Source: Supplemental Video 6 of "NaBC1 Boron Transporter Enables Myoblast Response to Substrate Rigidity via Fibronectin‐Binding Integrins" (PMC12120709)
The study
The authors grow mouse C2C12 myoblasts on polyacrylamide hydrogels of three stiffnesses (soft 0.5 kPa, medium 9 kPa, rigid 35 kPa) coated with an adhesion protein, with or without soluble boron (borax, 0.59 or 1.47 mM), which is used to stimulate the boron transporter NaBC1. They test how cells respond to substrate stiffness.

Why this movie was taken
It is one of nine videos cited with the actin flow measurements on fibronectin-coated gels. Live cells express LifeAct, which labels filamentous actin (grey; LifeAct-GFP in the methods, excited at 488 nm). Single panel, confocal, 40x oil objective, one frame every 2 s for about 4 min; the printed clock runs from 00m00s to 03m58s. Scale bar 20 µm. Cells were left to adhere for 24 h before imaging. The video has no descriptive caption, so which gel stiffness and boron dose it shows is not known.

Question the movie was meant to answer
How does actin move at the cell edge over time, and at what speed, under the given stiffness and boron condition?

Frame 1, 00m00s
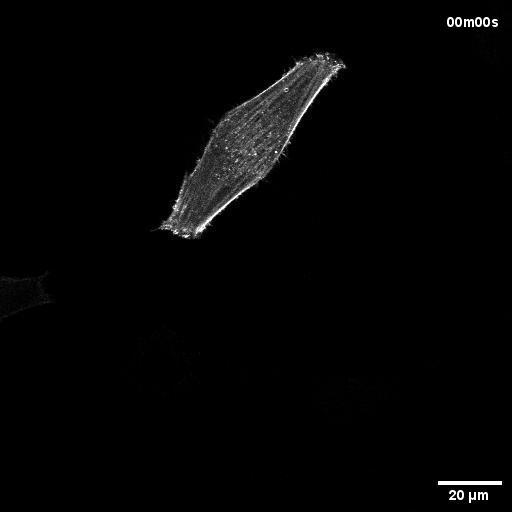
This C2C12 myoblast is gripping a fibronectin-coated gel and pulling on it through its actin skeleton, which LifeAct reports. In adherent cells generally, actin polymerises against the membrane at the edge, and that push plus myosin II pulling drives the network rearward. Integrins bound to fibronectin can couple this flow to the gel through talin and vinculin, acting as a molecular clutch: firm coupling slows the flow and passes force to the substrate, while slippage lets actin run back faster. Stiffness changes how the clutch loads, and the study asks whether stimulating NaBC1 with boron changes it too. The movie will probe this as actin movement at the edge.

After 24 h the cell is spread and polarised, about 75 µm long, with stress fibres running along its axis. Thick actin bundles line its inward-curving flanks, as expected of contractile cables strung between adhesions at the two ends, so the cell is probably under tension. Both blunt ends carry dense actin puncta and short spikes, probably small protrusions and adhesion-linked actin; neither has a broad lamellipodium, so no front is obvious. Puncta over the cell body could be endocytic actin or small dorsal protrusions. One still frame cannot give flow speed, and the gel stiffness and boron dose are unknown.

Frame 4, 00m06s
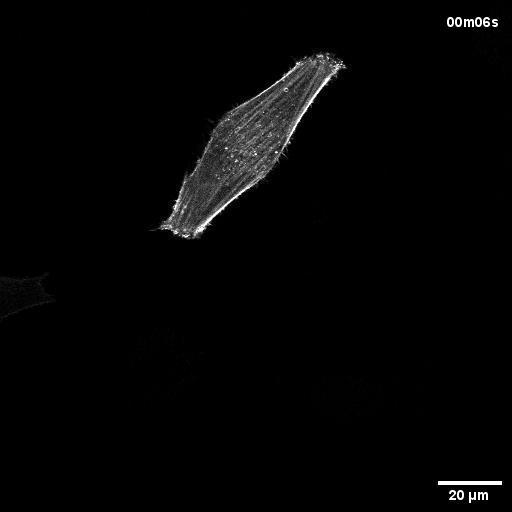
The cell holds its shape and its load-bearing actin stays put over these 6 s. Both ends, the cable-like flanks and the long stress fibres keep their positions, which suggests that contraction is balanced by the cell's anchorage to the gel. That steadiness does not mean the actin is static. In spreading cells, rearward flow ranges from 0.5 to 7 µm/min in the lamellipodium and from 0.05 to 2.5 µm/min in the lamellum behind it (PMC2535565), so edge actin could travel anywhere from almost nothing to about 0.7 µm in this time. Neither a firm nor a slipping clutch can be inferred yet.

The brightest puncta over the cell body also persist in place, as does a ring about 1.5 µm across near the upper end. Their persistence says little about identity, since endocytic actin patches in other cells often last tens of seconds; the ring might be actin around a vesicle. The axial fibres look slightly crisper, but a small focus shift could do this without new fibre assembly.

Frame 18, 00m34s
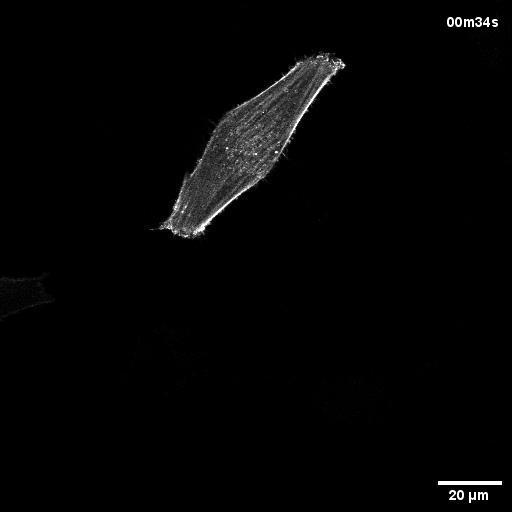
The cell keeps its overall pull on the gel while actin at its upper end slides slowly inward. Over 28 s both ends, the flank cables and the main axial fibres stay in place, so anchorage still balances contraction. At the upper end, a bar-shaped actin cluster on the rim has moved about 0.2 µm toward the cell body since the start and a punctum behind it about 0.4 µm, and the rim as a whole drifts inward at roughly 0.4 µm/min. The axial fibres do not drift, so this is not movement of the whole cell. The outer edge there barely shifts, so polymerisation probably replaces actin as it moves back. The lower end shows no measurable drift. The speed lies within the range reported for the lamellum of other spreading cells, but a slow speed alone does not prove an engaged clutch.

Over the cell body the brightest puncta persist and the smaller ones flicker without clear net loss. The actin ring is the exception: it dims by about 40% by 34 s, as a vesicle losing its coat might, though a slight focus shift could contribute.

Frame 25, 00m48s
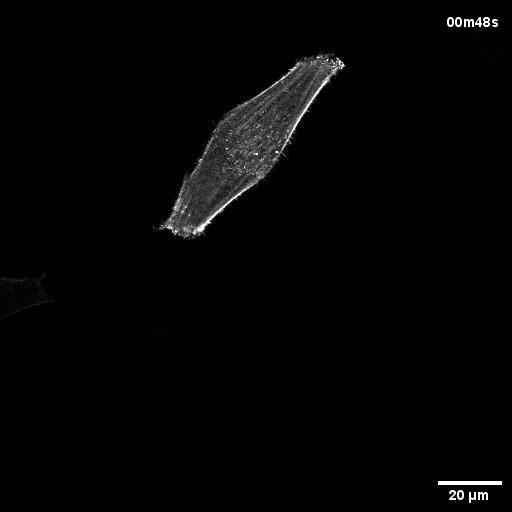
The cell keeps both ends anchored while remodelling a small protrusion at the lower one. The longest spike there, probably a filopodium, shortens by roughly 1–2 µm, mostly between about 38 and 48 s. Filopodia generally shorten when rearward flow and disassembly of their actin core outpace polymerisation at the tip, so this one may have stopped growing or failed to hold the fibronectin. The adjoining edge does not follow it inward, so any lost grip is local. The rate, several µm/min, is about ten times the inward drift of rim puncta at the other end, so tip disassembly or collapse probably contributes more than flow; the tip could also have lifted out of focus.

The flank cables persist, so tension is probably maintained, but the axial fibres look fainter while several bright puncta over the body hold their places. A slight upward focus shift could explain this without fibre disassembly. The ring sinks close to the local background by about 42–48 s.

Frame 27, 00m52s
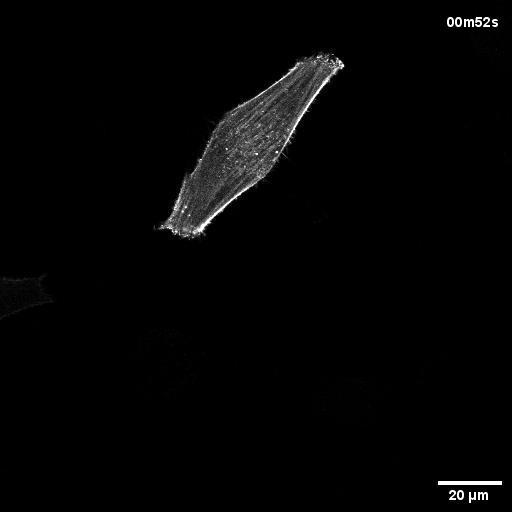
The cell's axial stress fibres were never lost: they are distinct again along much of the body within 4 s, at their old positions and orientation. Rebuilding a whole set of bundles that fast, in register and with no change in cell shape, is unlikely. This strengthens the earlier suspicion that the focal plane drifted up and has now come back toward the fibres, which probably lie near the gel. The mesh of fine puncta over the mid-body gives way to streaks in the same step, so some of those puncta probably sit higher, near the dorsal cortex, and the ring's fading may be partly focal too.

The flank cables and both ends hold, so tension and anchorage appear unchanged. The lower spike stays short without regrowing, and its neighbouring edge still does not retreat. At the slow drift seen at the upper end, actin would move only about 0.03 µm in 4 s, so this step adds nothing to the estimate of flow.

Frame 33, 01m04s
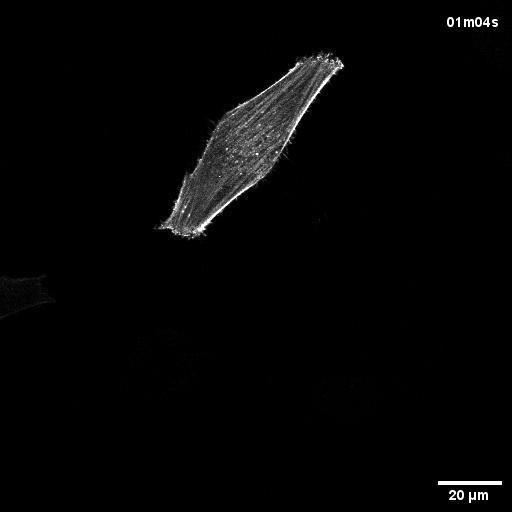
The cell stays tensed with its contractile frame in place, while some actin inside and at its upper end creeps. The flank cables and axial fibres keep their positions over these 12 s. The fibres become clearer still, especially in the upper arm and beside the bright puncta at the lower end. They sharpen along existing lines without any change in cell width or length, so this is more likely continued settling of focus onto fibres near the gel than new bundle assembly.

The puncta just above the lower end stay put, so they are probably anchored or sit where little flow occurs. The brightest mid-body punctum does not: it has crept about 0.5 µm obliquely toward one flank since the start, past stationary fibres. One small punctum appears in the lower body at about 1m00s and remains, perhaps a new actin patch or one brought into focus. At the upper end the outer corner has drawn back by roughly 0.3 µm during this interval, and rim puncta have now moved inward by about 0.4–0.8 µm since the start. Actin is therefore moving rearward there, slowly.

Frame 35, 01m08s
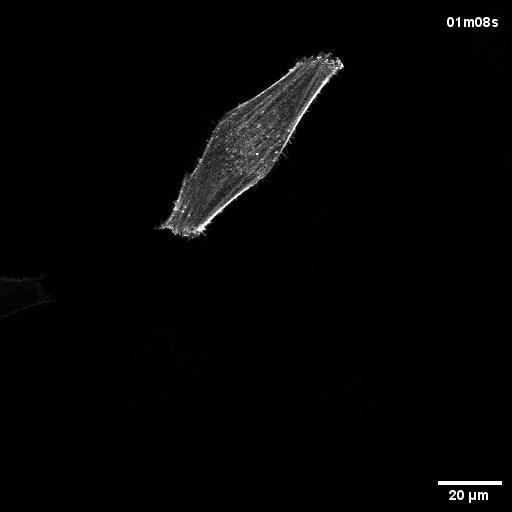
The cell stays anchored and under probable tension, while one of its small actin structures proves short-lived. The punctum that appeared in the lower body at about 1m00s is gone by 1m06s, before the nearby axial fibres soften much. A patch that disassembled or moved out of the focal plane would both fit, and its brief life alone does not identify it as endocytic. The brightest mid-body punctum and the cluster above the lower end remain present, so they are longer-lived structures.

By 1m08s the axial fibres look softer and finer puncta stand out over the mid-body, with cell shape and flank cables unchanged. This repeats the earlier pattern and more likely reflects another small focus shift than fibre loss; the settling of focus I described at 1m04s was therefore temporary. Four seconds is too short for the upper end's slow inward drift to show, and neither end advances.

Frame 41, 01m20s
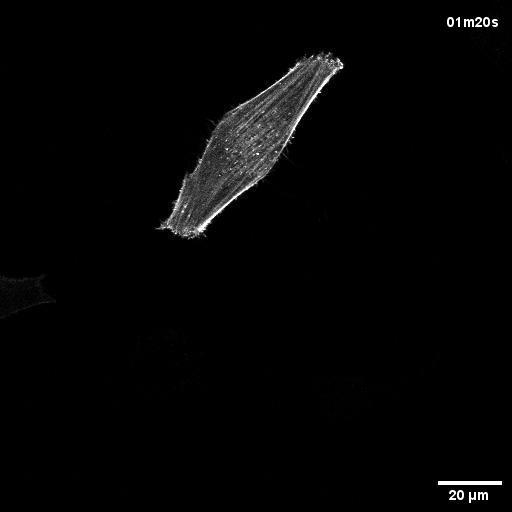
The cell keeps its tension-bearing layout: the flank cables and the axial fibres hold position, so anchorage still appears to balance contraction. The fibres sharpen gradually along their existing lines, most clearly in the upper arm and through the mid-body, again more likely from focus returning toward them than from new bundle assembly.

Most bright mid-body puncta stay distinct as the fibres sharpen, and many line up in short rows parallel to them. Some therefore probably lie at or near the stress-fibre level, so my earlier dorsal placement may hold only for the finer puncta that come and go. One bright punctum beside the flank dims by about 40% in these 12 s, so local actin loss fits it better than focus. The brightest mid-body punctum continues its slow oblique creep, now about 0.7 µm from its starting place.

At the upper end, rim puncta have moved inward by about 0.5–0.9 µm since the start, and the outer corner lies about 0.6 µm inside its first position. The rim behind the rest of that edge drifts inward without the edge retreating, so local polymerisation probably keeps pace there.

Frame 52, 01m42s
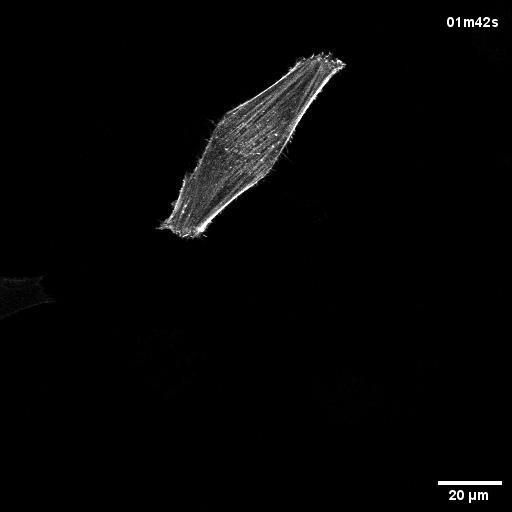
The cell re-extends its upper corner while it reorganises actin over the mid-body. From about 1m24s the corner moves out by roughly 0.6 µm, regaining the ground it had lost, even though rim puncta behind it keep moving inward (about 0.7–1 µm since the start). Polymerisation at that corner must therefore outpace the rearward flow for now. At the lower end's opposite corner from the earlier spike, a new spike lengthens to about 1 µm farther out by 1m40s, and a faint bump forms on the flank near that end; both are probably small local protrusions.

The brightest mid-body punctum dims to about half by 1m40s, and the punctum beside the flank is lost as well, while most of the cluster above the lower end persists. A new bright punctum appears just inside the flank at about 1m38s. From about 1m32s, puncta across the mid-body become a dotted arc, nearly continuous by 1m42s, about 10 µm long and crossing the stress fibres. It could be actin at the nuclear margin or a dorsal fold or arc; axial fibres sharpen at the same time, so focus may have revealed it rather than new assembly.

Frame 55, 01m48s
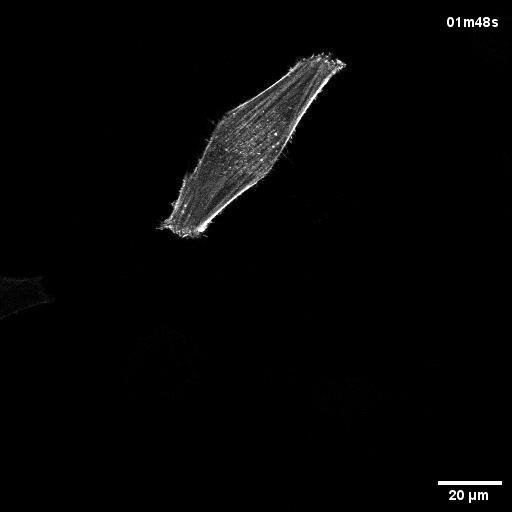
The cell keeps its tension and anchorage, while the mid-body actin arc breaks back into separate puncta. The arc is already dotted at 1m44s and only a few puncta mark its line by 1m48s, as the axial fibres soften over the same few seconds. Since arc and fibres sharpened together and now fade together, the arc probably lies near the fibre level and focus has drifted up again. This weakens my dorsal fold idea, though actin disassembly along the arc could add to the loss.

The punctum near the flank that appeared at about 1m38s stays bright as the fibres soften. It is therefore less tied to sharp focus at the fibre level, and local actin assembly explains its appearance better than focus does.

The upper corner edges out by about another 0.2 µm, and the spike at the lower end and the bump on the lower flank persist, so these protrusions were not momentary flicker. Net growth at the corner continues to exceed the slow rearward drift of actin behind it.

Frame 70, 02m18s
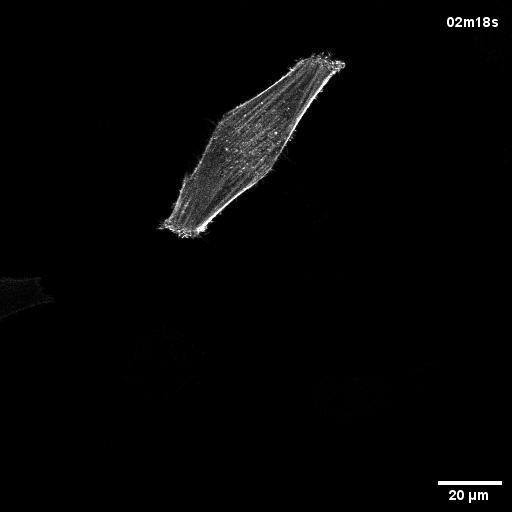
The cell keeps its contractile frame anchored while actin turns over inside it and flows inward at the upper end. The flank cables and axial fibres hold position over 30 s. The cluster above the lower end, long the steadiest feature there, begins to dim at about 2m08s and has lost roughly a third of its signal by 2m18s; a neighbour was already fading. The fibres beside them remain visible, so local actin loss is a reasonable explanation, though the fibres soften slightly too.

Two puncta near the flank fade, while one on the opposite side of the mid-body brightens by about 2m04s and persists. Opposite changes at similar times fit site-by-site assembly and disassembly. The punctum that appeared at 1m38s stays bright and has crept about 0.5 µm.

At the upper end, rim puncta have now travelled about 1.2 µm or more inward since the start, while actin at one shoulder moves faster, nearly 2 µm/min, and merges with the end of the flank cable by about 2m12s. The upper corner reaches its outermost position near 2m02s and then starts to draw back. The lower-end spike shortens by about 1 µm and the flank bump flattens, so both protrusions were transient.

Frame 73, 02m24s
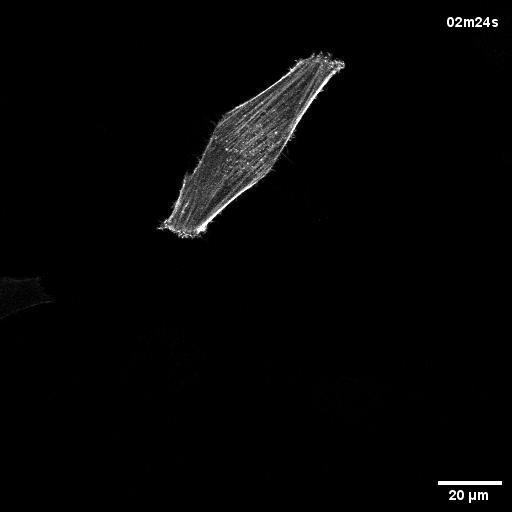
The cell keeps its contractile frame anchored, and the main change over these 6 s is probably which layer of its actin is in focus. The axial fibres soften slightly at first, then sharpen along their existing lines, mostly in the last 2 s, too fast and too much in register for new bundle assembly.

As they sharpen, a dotted row of puncta crossing them stands out again at mid-body, ending at the punctum that brightened by about 2m04s. If this is the earlier arc, its actin probably persisted near the fibre level, and its apparent break-up by 1m48s was largely focal. The row's stable place would fit actin near the nuclear margin, but without a nuclear marker that stays a guess.

The cluster above the lower end brightens slightly as the fibres sharpen, so part of its recent dimming was focal. The punctum that appeared near the flank at 1m38s keeps its brightness, so it probably spans some depth. The upper corner draws back by about another 0.1 µm; any other inward movement at the ends is too small to see in 6 s.

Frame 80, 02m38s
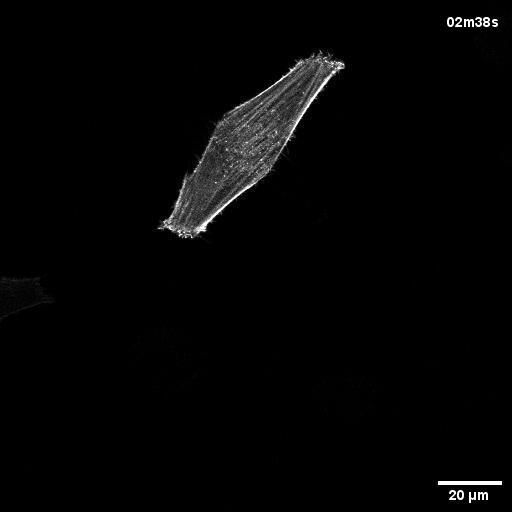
The cell keeps its contractile frame under probable tension while small actin structures form at one site and shrink at others. The flank cables hold for 14 s, so anchorage still appears to balance contraction. A punctum appears in the lower body at about 2m28–2m32s, on the dimmer side of the axial fibres, and is distinct through 2m38s. Local actin assembly would fit its isolated appearance, but its arrival overlaps with softening of the fibres, so focus could also have revealed it. The punctum that appeared near the flank at 1m38s dims by about a third and stretches, and the cluster above the lower end falls to about half its earlier brightness; both suggest local disassembly.

By 2m38s the fibres are softer and the row crossing them has become scattered puncta again, although the punctum at its end stays visible in place. This repeats the focal pattern and does not require loss of stress fibres or of the row's actin. At the upper end a rim punctum creeps inward by about 0.1 µm, at roughly 0.5 µm/min, while the edge in front of it scarcely moves, so growth and flow there remain nearly matched.

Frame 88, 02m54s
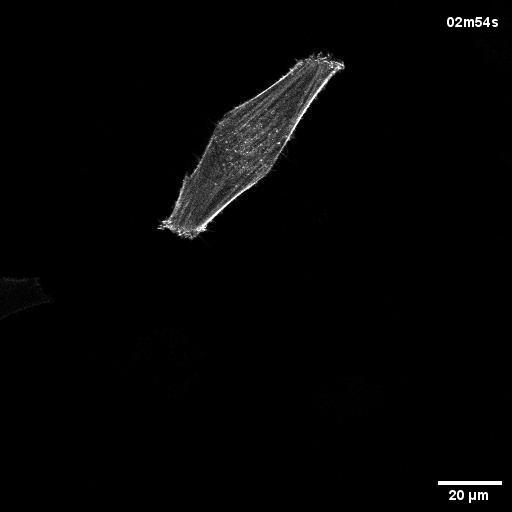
The cell keeps its contractile frame anchored while the actin puncta inside it turn over site by site. Over 16 s the flank cables hold position. A punctum just inside the flank at mid-body becomes distinct by about 2m48s and stays bright through 2m54s. The one that appeared in the lower body dims to a little over half its brightness by about 2m44s, then partly recovers by 2m54s. The cluster above the lower end is now less than half as bright as at its peak. These differing changes would fit local actin assembly and disassembly, perhaps at endocytic or small dorsal structures, although different heights could contribute.

The row crossing the axial fibres is still recognisable as puncta at mid-body while the fibres soften toward 2m54s, so not all of its actin is tied to the fibre level, as I had proposed.

At the upper end the dense puncta rearrange into finer, partly linear features, and a rim punctum continues inward at about 0.5 µm/min. At the outer corner of the lower end, where the long spike shortened earlier, several short prongs begin to separate, so polymerisation there may be dividing among small protrusions without moving the edge as a whole.

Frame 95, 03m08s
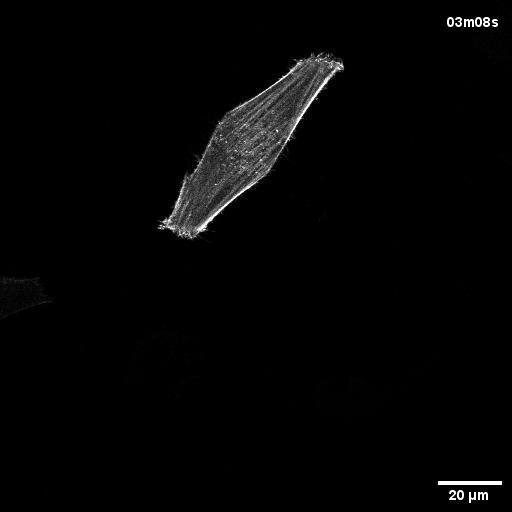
The cell keeps its contractile frame anchored while actin at one small interior site strengthens again. The flank cables hold for 14 s. The lower-body punctum, already recovering at 2m54s, is brighter by about 3m00s and stays so through 3m08s, lying about 0.6 µm from where it first appeared. It remains bright while the axial fibres soften around 3m06s and sharpen again, so focus alone explains it poorly. Actin is probably being rebuilt on a persisting, slowly creeping structure, perhaps an endocytic patch or vesicle, so the earlier dimming need not mean that structure was lost. Its creep makes a fixed adhesion less likely.

The punctum just inside the mid-body flank dims somewhat by 3m08s while its neighbour brightens, again fitting site-by-site turnover, though height differences could contribute. Fine spikes stand out along the opposite flank at 3m08s, but the fibres sharpen too, so these may be existing filopodia coming into focus.

The upper corner draws back by a further 0.2 µm, so its advance between 1m24s and 2m02s has now been undone and retreat outweighs growth there. At the lower end the short prongs on the outer corner become more distinct.

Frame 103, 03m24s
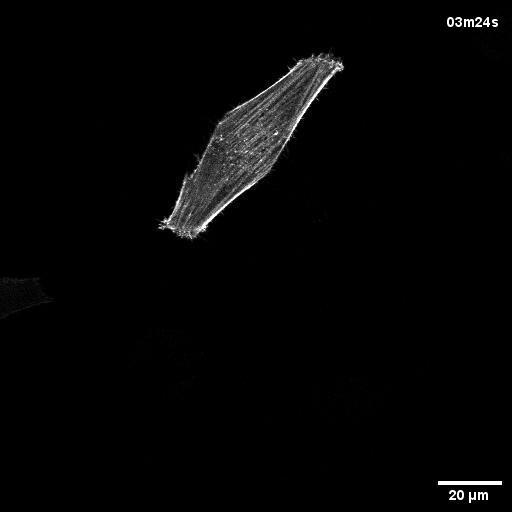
The cell keeps its contractile frame anchored while actin builds up at one site just inside the mid-body flank. The punctum that was still bright there at 3m08s enlarges from about 3m14s into a short, curved patch roughly 1 µm across by 3m22s, more than doubling its signal, then looks less compact at 3m24s. Its centre shifts by about 0.7 µm as it grows. The neighbouring fibres change little, so local polymerisation explains it better than focus. Actin around an internalising vesicle or a small dorsal ruffle would fit, but there is no membrane or endocytic marker to decide.

Meanwhile the lower-body punctum dims between about 3m16s and 3m24s, so its rebuilt actin was again short-lived. As it fades, a separate punctum appears about 4 µm away at 3m18s and stays bright. A short streak just above the lower end is also clear, at the site of a punctum that belonged to the earlier cluster; this may be renewed assembly, although sharpening fibres could contribute.

The flank cables hold. Rim actin at the upper end continues inward at about 0.5 µm/min, and the prongs at the lower outer corner spread into a small tuft, so the two ends are remodelling differently.

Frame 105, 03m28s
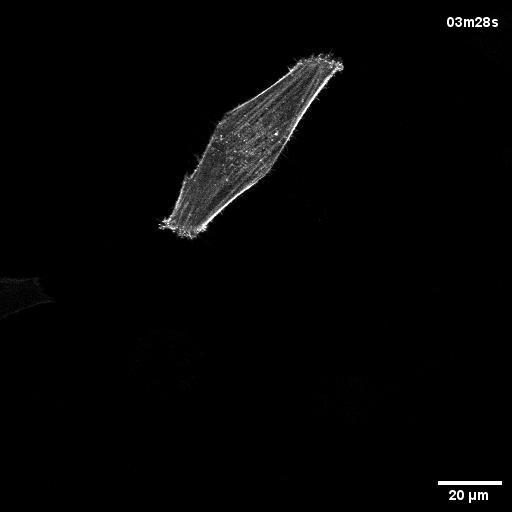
The cell keeps its contractile frame anchored, and the main change over these 4 s is probably another small focus shift away from the stress fibres. The axial fibres soften along their whole length by 3m28s without moving, as do many of the mid-body puncta between them, while both ends and the flank cables hold.

The curved actin patch just inside the mid-body flank keeps its signal and gathers into a denser core with a short tail, so its looser look at 3m24s was not the start of disassembly. Because it remains bright as the fibres soften, its actin probably sits slightly above them or spans more depth, as a vesicle coat or small dorsal ruffle might. The short streak above the lower end dims slightly with the fibres, so focus affects how clearly it shows, but it does not vanish.

At the upper end's slow inward drift, rim actin would move only about 0.03 µm in this time, so no further flow can be read from this step.

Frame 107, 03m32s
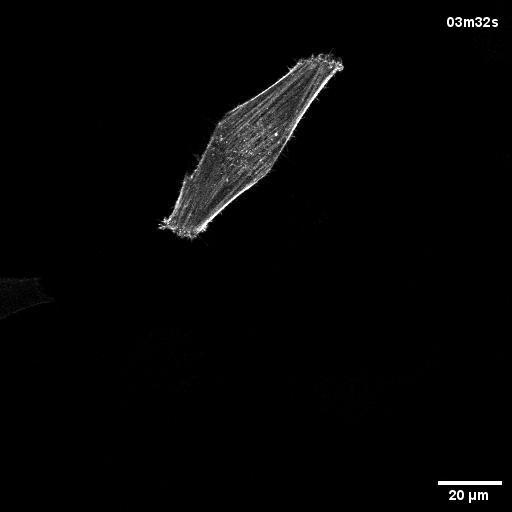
The cell keeps its contractile frame anchored while the actin patch just inside the mid-body flank gathers into a smaller spot. The patch is irregular at 3m28s and 3m30s, then a single round punctum by 3m32s. Its total signal falls by only about 15% and its core stays bright, so its actin has mostly become more compact, with little lost so far. A vesicle drawing its actin close or a small ruffle collapsing would both fit. However, the axial fibres sharpen in the same last 2 s, and if the patch sits above them, as I suggested, the focal plane may simply be cutting less of it.

The fibres return along their old lines, with dotted puncta again visible among them at mid-body, so their softening at 3m28s was focal rather than a loss of bundles. Both ends and the flank cables hold, so tension is probably unchanged. Four seconds is too short for the slow inward drift at the upper end to show.

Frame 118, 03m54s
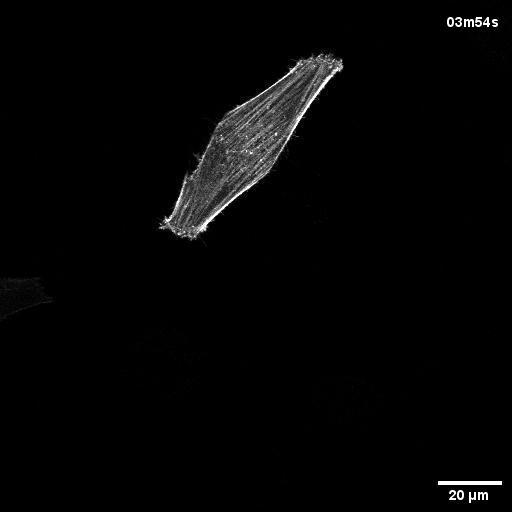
The cell keeps its contractile frame anchored while actin persists at some interior sites and is lost at others. The punctum just inside the mid-body flank stays compact but loses about half its total signal by about 3m50s, then dims further at its core as the axial fibres sharpen by 3m54s. Slow actin loss after compaction would fit a vesicle shedding its coat, though the spot outlasts the interval. The newer lower-body punctum, first seen at 3m18s, fades by about 3m40–3m44s, probably another local disassembly. Above the lower end, by contrast, a site of the earlier cluster brightens again from about 3m44s, so at least one such site regains actin.

The row of puncta crossing the fibres is recognisable again from about 3m44s and clearest at 3m54s, at its old place. Its repeated return suggests a lasting structure, perhaps at the nuclear margin, seen better or worse as focus shifts.

The flank cables hold. At the upper end, the longest-followed rim actin has moved about 1.3–2 µm inward since the start, and the outer corner lies about 0.7 µm inside its first position. Elsewhere on that edge polymerisation must nearly replace what flows back.

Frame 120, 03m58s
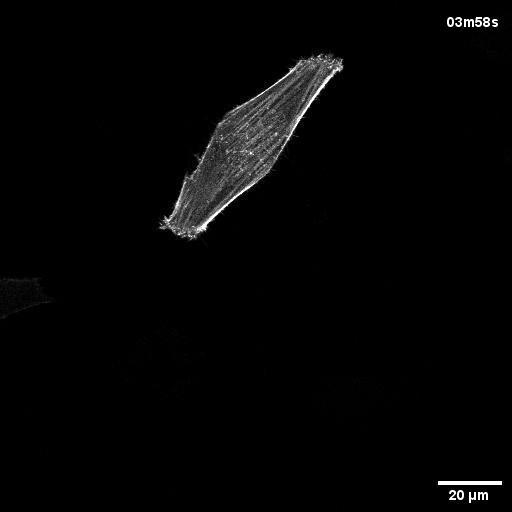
The cell ends the movie with its contractile frame intact and actin still moving slowly inward at one end. Over these last 4 s the axial fibres soften slightly along their existing lines, most clearly near the lower end, again more likely from focus than from fibre loss. The row of puncta crossing them stays recognisable at mid-body, as does the punctum just inside the flank, so neither depends entirely on sharp focus at the fibre level.

Across nearly 4 min the flank cables move by only a few tenths of a µm while small actin structures turn over between them. At the upper end, rim actin drifts inward at about 0.3 µm/min on average, with single puncta mostly at 0.3–0.8 µm/min; at the lower end the drift is only about 0.1 µm/min. Most of the upper outline stays put, so polymerisation there probably replaces nearly all the actin that flows back, and the corner's slow retreat shows where it does not. Such slow flow would fit well-coupled actin, but also weak contraction or slow assembly, and faster flow of dim actin between the puncta could be missed. With the gel stiffness and boron dose unknown, the clutch state cannot be assigned.

